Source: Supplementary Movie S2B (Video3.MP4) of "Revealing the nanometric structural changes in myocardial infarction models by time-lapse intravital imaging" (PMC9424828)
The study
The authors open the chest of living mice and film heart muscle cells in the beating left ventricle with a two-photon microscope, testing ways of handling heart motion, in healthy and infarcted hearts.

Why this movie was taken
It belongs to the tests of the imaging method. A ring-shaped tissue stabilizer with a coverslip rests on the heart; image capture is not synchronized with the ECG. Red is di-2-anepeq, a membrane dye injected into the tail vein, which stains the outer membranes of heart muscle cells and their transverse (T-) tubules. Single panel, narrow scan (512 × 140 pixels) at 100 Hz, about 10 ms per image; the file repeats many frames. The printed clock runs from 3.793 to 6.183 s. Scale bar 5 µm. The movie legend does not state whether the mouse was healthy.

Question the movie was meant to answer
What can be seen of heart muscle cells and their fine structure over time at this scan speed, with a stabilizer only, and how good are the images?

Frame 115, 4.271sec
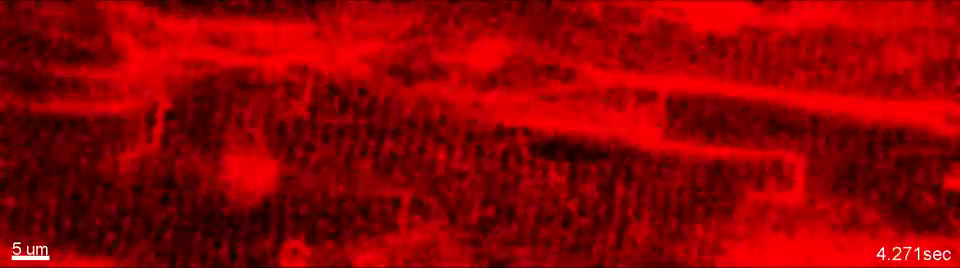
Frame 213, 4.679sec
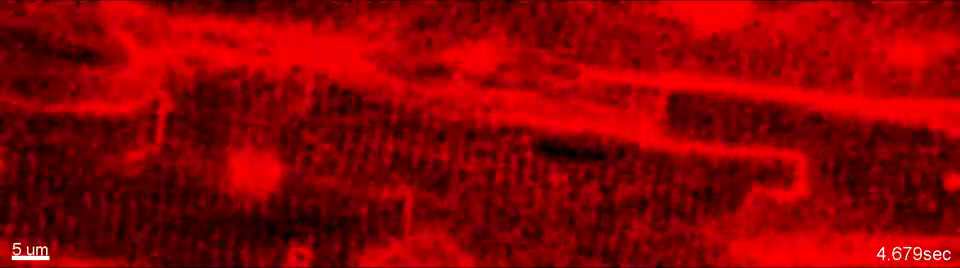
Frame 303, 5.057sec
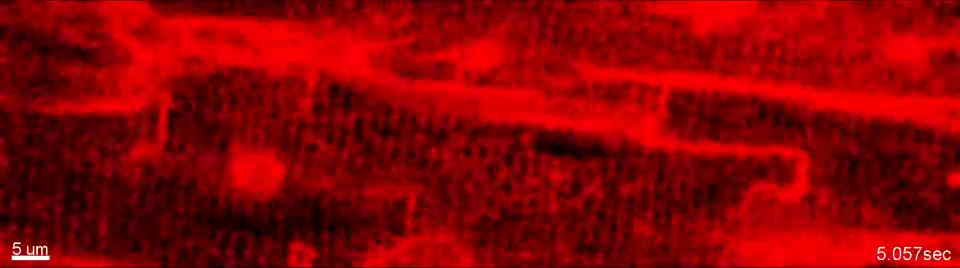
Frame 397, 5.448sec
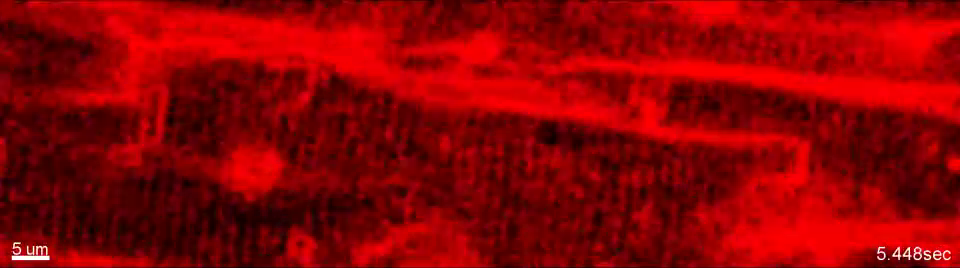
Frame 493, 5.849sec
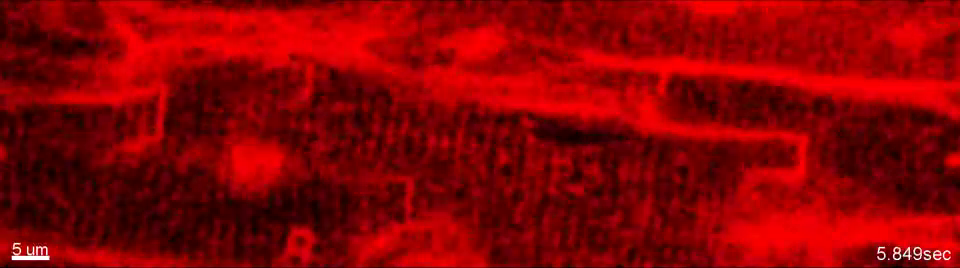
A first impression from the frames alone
Landmarks separate more than T-tubule rows do, so the stretch is not shared evenly by the sarcomeres. Seen (measured in the notes): the body moves 6-9% away from the step while T-tubule spacing beside the step rises about 3-6%, with no clear rise at the far end of the lower cell. Inference: part of the length change may be taken up by stepped discs, by neighbouring myocytes sliding past one another, or by unequal compliance along a cell. Tilt of sloping membranes could also add apparent separation. How strain divides between sarcomeres, discs and clefts in the living wall would be worth knowing, and the dye shows all three.

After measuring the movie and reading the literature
Apparent extra stretch depends on the landmark chosen
In one field of a beating mouse heart a bright body moves away from a stepped cell junction more than the sarcomeres lengthen in 6 of 6 motion events, but a membrane step on the muscle nearby moves away from that junction nearly as much as the sarcomeres do, so the extra separation depends on the landmark and is not good evidence that cell junctions stretch.

Untested first. Image depth is unknown, strain across a disc was not measured, and only one field with six events was available. The claim concerns these cells alone.

Heart muscle is a chain: sarcomeres in series inside cells, cells joined at stepped discs. If landmarks separate more than the sarcomeres between them lengthen, something else may be giving way. The first reader proposed this from a round body and a large stepped junction.

The mismatch is there. Body-to-step distance outruns tubule spacing in 6 of 6 events, by 2.8 +- 0.4% at the peak and 1.3 +- 0.4% as the event subsides. The count of tubules between them rises from 39.5 to 40.95 and 40.0, although a fixed piece of muscle keeps its count. The spacing measurement recovered 5.8 of an imposed 6%. One detail fails: the far end of the lower cell lengthens in the falling phase, though not at the peak.

A second landmark changes the reading. A short membrane step, apparently on the same cell, moves away from the large step as much as the tubules do within 0.5 points in 5 of 6 events, and by 1.1 points more in the sixth. The body exceeds it in 6 of 6. Mean excesses are 0.36 +- 0.23% and 1.47 +- 0.25%. Across 143 images the short step follows tubule spacing with slope 0.93, the body 1.22.

Several measurements go the other way. Short step to upper disc exceeds the tubules by 0.81 +- 0.19%, and the left disc by about 1.5%. So some left-end excess is not the body alone. In roughly matched shallow images the excess remains about one half tubule, and depth proxies explain at most a quarter of its variance.

The cause is therefore inferred. The optical section visibly changes, and in the dip the distance falls with little tubule change; an oblique body cut at changing depth fits, but sliding or larger strain at the left also could. Left sarcomeres lengthen more than right in 6 of 6 events with all rows, but in a narrower row set the 2 testable events show no gradient.

In Video2 landmark distance again varies more than spacing, cause untested.

The source paper shows apparently these cells and warns of axial motion; a review says residual axial motion prevents following one plane; uneven sarcomere length is described in frozen hearts. What remains is a caution about landmark choice, not evidence that discs or clefts stretch.

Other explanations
1. Discs or clefts take up part of the stretch (first reader), about 10%. For: body-step count mismatch in 6 of 6; short step to upper disc excess 0.81 +- 0.19%. Against: short step to large step agrees with tubules within 0.5 points in 5 of 6. Strain across a disc itself was never measured.
2. Larger sarcomere strain at the left end, about 15%, may coexist. For: left above right in 6 of 6 events with all rows, 3.8 +- 0.5 points; the left disc is also in excess. Against: with two rows only 2 of 6 events could be compared, with no gradient (-0.7 +- 0.3); other rows 0 of 6 usable; an earlier window near the step rose 4.4% in the fall. Windows may cross cell borders.
3. Sliding of the body in its cleft or of neighbouring cells, about 20%. Fits the body being the largest outlier; cannot be separated from depth in one plane.
4. Within-image scan skew, about 5% here: body and step lie within some 30 of 268 rows (inference).
5. Weak period estimator, under 5%: 5.8 of 6% recovered.

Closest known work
PMC4428079 (opened, passages) is nearest for the explanation: axial motion remains with stabilizers, prevents imaging one plane through the cycle, and matters when following one myocyte. Same class of problem; it does not, in the passages read, compare landmarks with striations.
PMC13057215 (opened, passages) is nearest for uneven strain: rapidly frozen rat hearts show nearly uniform shortening at peak systole and patchy sarcomere lengths in diastole, within and between myocytes. Fixed tissue, no tracked landmarks.
PMC9424828 (opened): source paper, same cells, mean sarcomere length only.
PMC4692490 and PMC10355805: not in the open collection, not read.
Left as new: only a worked caution that landmark choice changes the apparent strain, in one field.

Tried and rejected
Pooled log-frequency lag: values near zero with implausibly narrow ranges, probably set by the fixed spectral background; dropped. Taken at face value it gave R1 +5.6% at the peak and little elsewhere.
Texture matching of consecutive images: slope 0.24 on landmark strain. This went in favour of a mismatch, but had no positive control.
First fixed windows: partly off the cell at the peak; replaced.
Left disc to short step (+7.9%, excess 4.65 +- 1.99% in the fall) and upper disc to step (excess -0.50 +- 0.59% fall, -5.1 peak, -6.1 dip), a check: short and noisy, probably mismatched in deep images.
Events recur at 2.64 Hz with a strong 5.28 Hz component. Without ECG they could be beats, alternate beats or ventilation.
Correction to my first draft: I said the Video2 distance changes coincide with visibly scan-distorted images. That was not checked and is withdrawn.

